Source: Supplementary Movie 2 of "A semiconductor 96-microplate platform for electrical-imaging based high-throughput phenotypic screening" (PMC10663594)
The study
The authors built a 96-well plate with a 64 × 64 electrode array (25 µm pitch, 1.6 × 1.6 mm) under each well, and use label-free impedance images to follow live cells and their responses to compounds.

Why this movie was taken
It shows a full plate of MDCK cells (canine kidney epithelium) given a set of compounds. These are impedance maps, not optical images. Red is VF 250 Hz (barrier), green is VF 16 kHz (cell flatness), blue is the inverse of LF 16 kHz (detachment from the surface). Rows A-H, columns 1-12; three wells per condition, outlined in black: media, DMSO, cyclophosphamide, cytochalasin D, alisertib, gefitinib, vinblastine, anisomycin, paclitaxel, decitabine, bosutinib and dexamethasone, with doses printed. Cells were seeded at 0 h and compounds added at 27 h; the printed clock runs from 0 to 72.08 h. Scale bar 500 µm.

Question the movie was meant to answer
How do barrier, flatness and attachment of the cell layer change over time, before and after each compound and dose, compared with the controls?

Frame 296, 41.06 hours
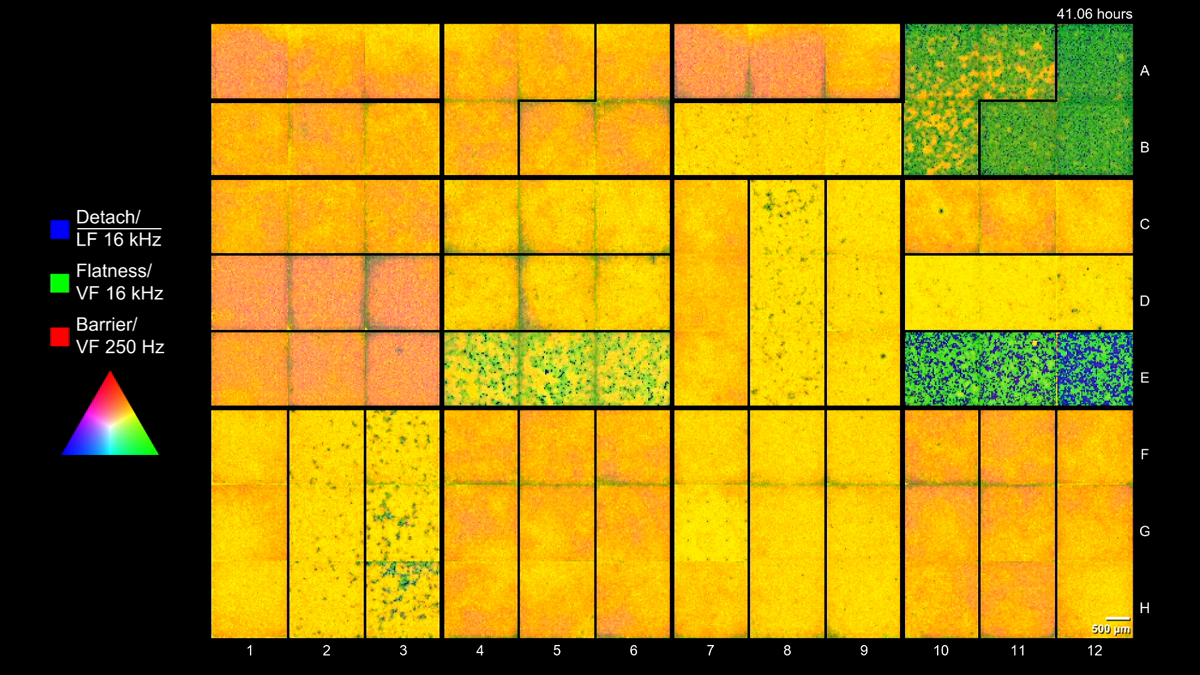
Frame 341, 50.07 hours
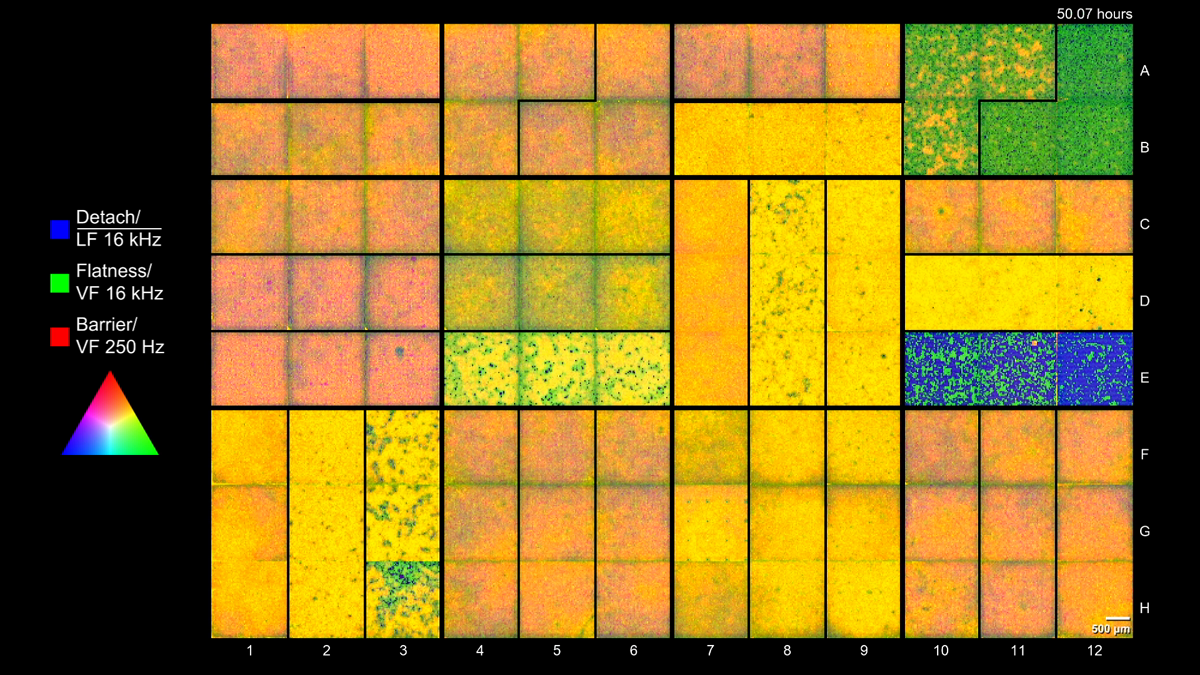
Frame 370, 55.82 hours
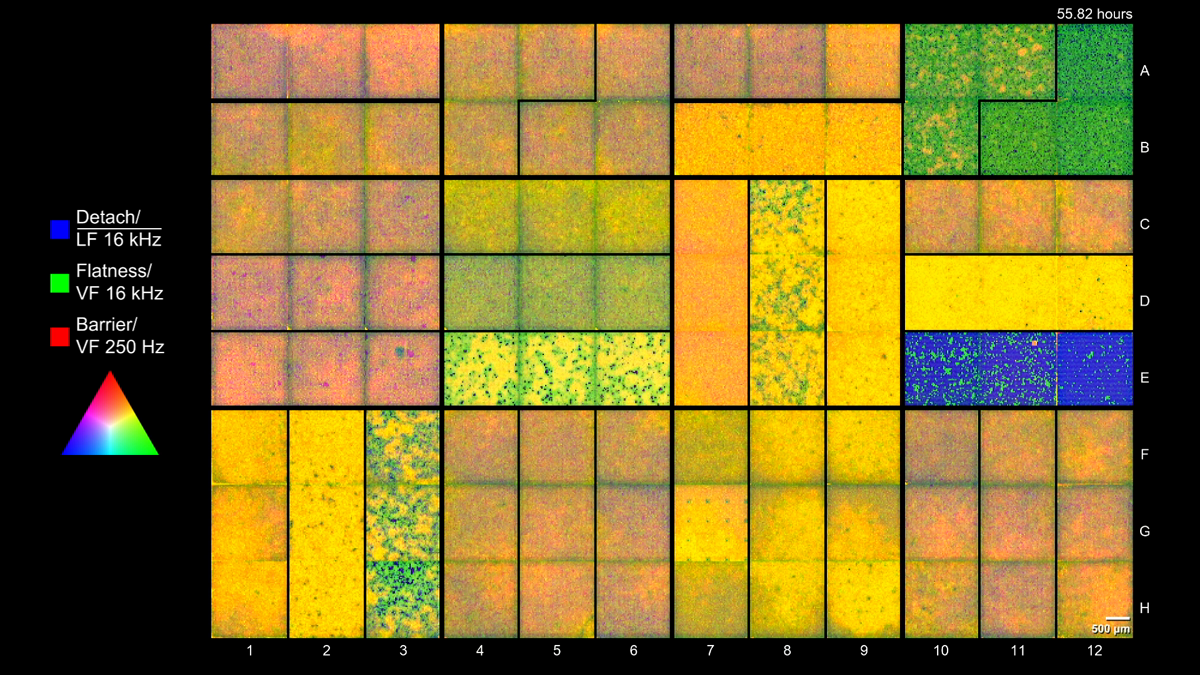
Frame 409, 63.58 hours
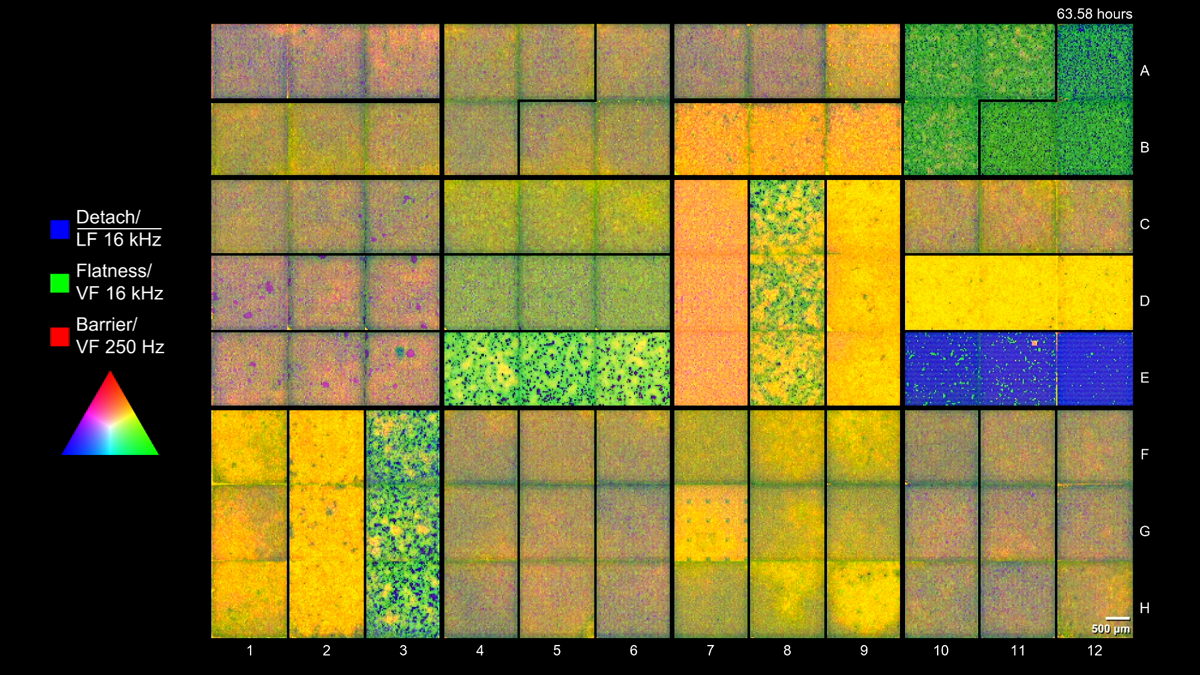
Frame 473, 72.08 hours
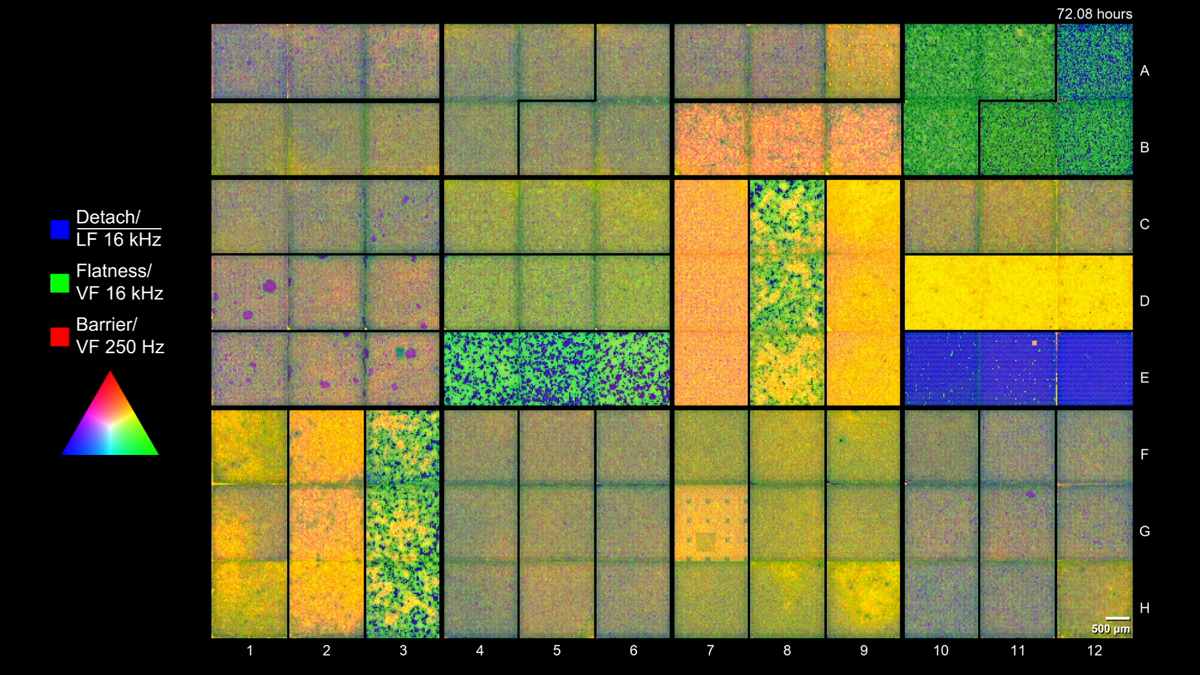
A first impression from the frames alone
The late control drift separates into a flatness/attachment part and a barrier part, which compounds shift in opposite ways. Seen: control sheets first lose flatness and gain diffuse detachment signal, then lose barrier. In 0.1 µM vinblastine and 0.2 µM cytochalasin D, flatness falls late while barrier stays high almost to the end. In 1 and 10 µM gefitinib, barrier falls while flatness stays above controls. Inference: cell shape or crowding and junctional ion resistance are probably under separate control, so barrier loss in controls need not follow from crowding. Barrier clipping hides changes before about 45 h, but the late contrast is large.

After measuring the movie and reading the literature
Drugs separate cell-layer tightness from cell flatness
In kidney cell sheets several drugs (gefitinib, bosutinib, low paclitaxel) keep cells flatter while the electrical barrier falls, low vinblastine does the reverse, and low cytochalasin D mainly delays both; the paper's own unclipped curves already plot all of this.

What cannot be tested comes first. The vinblastine half of the finding is invisible in this movie: red stays saturated in 3 of 3 wells. No TER, cell height, nuclear count or claudin data exist to test the cause.

The movie shows a kidney epithelium that loses attachment, flatness and then, apparently much later, its barrier. The late step is mostly a display effect. In DMSO wells 90-95% of pixels are saturated in red from about 15 to 43 h, apart from the dimmed frames after addition. Red unclips only after roughly a 60% fall, judged by matching unclip times to the published traces. Unclipped, control barrier and flatness fall almost together. A short lag is reported by the authors: barrier peaks after detachment begins.

The three drugs then split. Cytochalasin D 0.2 µM is delay: at matched flatness 3 of 3 wells lie within the inert range, and the published mean is equal to or below control. This half of the claim fails. Gefitinib is a real shift: at green 175, 6 of 6 wells have red 157-188 while 33 of 33 inert wells have 253-254. The published traces show a near-control barrier with slowed flatness loss. But it is not special: bosutinib (7 of 7 wells that reach that flatness) and paclitaxel 0.01 µM (2 of 2) move the same way (traces). Alisertib does the opposite to flatness at a near-control barrier. Vinblastine 0.1 µM, from the published mean of three wells, rises to about +78% at 27 h with flatness about -38%, then returns to baseline by 36-38 h.

So the two readouts are partly independent on this plate, for the drugs counted. That is as wide as the evidence goes. 'Separate control of junctions and shape' remains inference: VF 250 Hz can respond to the gap under cells and to cell size, the paper calls each measurement a blend, and models of MDCK layers use separate junctional and under-cell terms.

The control drift recurs in Movie 1. Movies 3 and 4 cannot test the drug contrast, since those cells form no barrier and Supp. Figs. 9-10 omit VF 250 Hz.

The nearest paper is the source. Supp. Fig. 8 plots every trace needed, and the authors claim independence and name vinblastine and cytochalasin D as barrier modulators. What is left is an undiscussed, dose-specific vinblastine time course on one plate, with no precedent found by title-and-abstract search. Interest is low.

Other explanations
1. Clipping makes the whole pattern. Right for the long control lag and the cytochalasin D contrast; wrong for gefitinib, which unclips at different flatness in 6 of 6 wells, and for vinblastine in unclipped means. About 10% as the whole explanation.
2. One process at different speeds. Fits cytochalasin D roughly; excluded for gefitinib and bosutinib and vinblastine. About 5%.
3. 'Barrier' includes the current path under the cells, so VF 250 Hz can change with cleft and cell size. Impedance models fit junctional and under-cell resistance as separate terms; this paper does not model them. Not excluded for any drug. Against it as sole cause in vinblastine: LF 16 kHz falls nearly as in controls while VF 250 Hz rises.
4. Division block gives fewer, larger cells and less junction length. Untested; against a simple form, vinblastine 1 and 10 µM and paclitaxel do not raise VF 250 Hz above baseline for long.
5. Plate position, vehicle or chip. Media row A differs from DMSO at green 158 and media well A9 is an outlier (final green 162 versus 132-139), but no inert well reaches the gefitinib range at green 175.

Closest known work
Nearest: PMC10663594 (source, opened): same wells and parameters plotted, independence claimed. Left as new: only the wording of the contrast, and the undiscussed vinblastine 0.1 µM time course.
PMC11244256 (opened): MDCK impedance with junctional and under-cell resistance as separate parameters; same principle, none of these drugs in the passages read.
PMC1402323 (opened): TNFα/IFNγ raise MDCK TER together with paracellular flux; cites EGF receptor activation raising TER with less claudin-2. Different agents, no flatness.
PMC4363821, PMC10417749, PMC1977668 (abstracts only): claudin-2 loss raises TER; cingulin/paracingulin knockout modestly raises MDCK TER; vinblastine transport across epithelia, not its barrier effect.
No open paper found on low vinblastine raising MDCK resistance while flatness falls; titles and abstracts only.

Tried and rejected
- Matched-green test of vinblastine 0.1 µM in the movie: uninformative, 3 of 3 wells and the controls are clipped.
- Reading the control order of barrier and flatness loss from colour: rejected, red is clipped for about the first 60% of the fall.
- Cytochalasin D as a barrier-sparing partner of vinblastine: rejected, 3 of 3 wells on the control path.
- Gefitinib as a special case: rejected on recheck, bosutinib and paclitaxel 0.01 µM share the shift.
- Gefitinib speeding barrier loss: the movie suggests it for 10 µM (red under 200 at 50-52 h against 56-57 h in DMSO); unclipped means differ by a few points.
- Other cell lines as a test: no VF 250 Hz barrier.
- Source data file: not available; figure values read by eye.

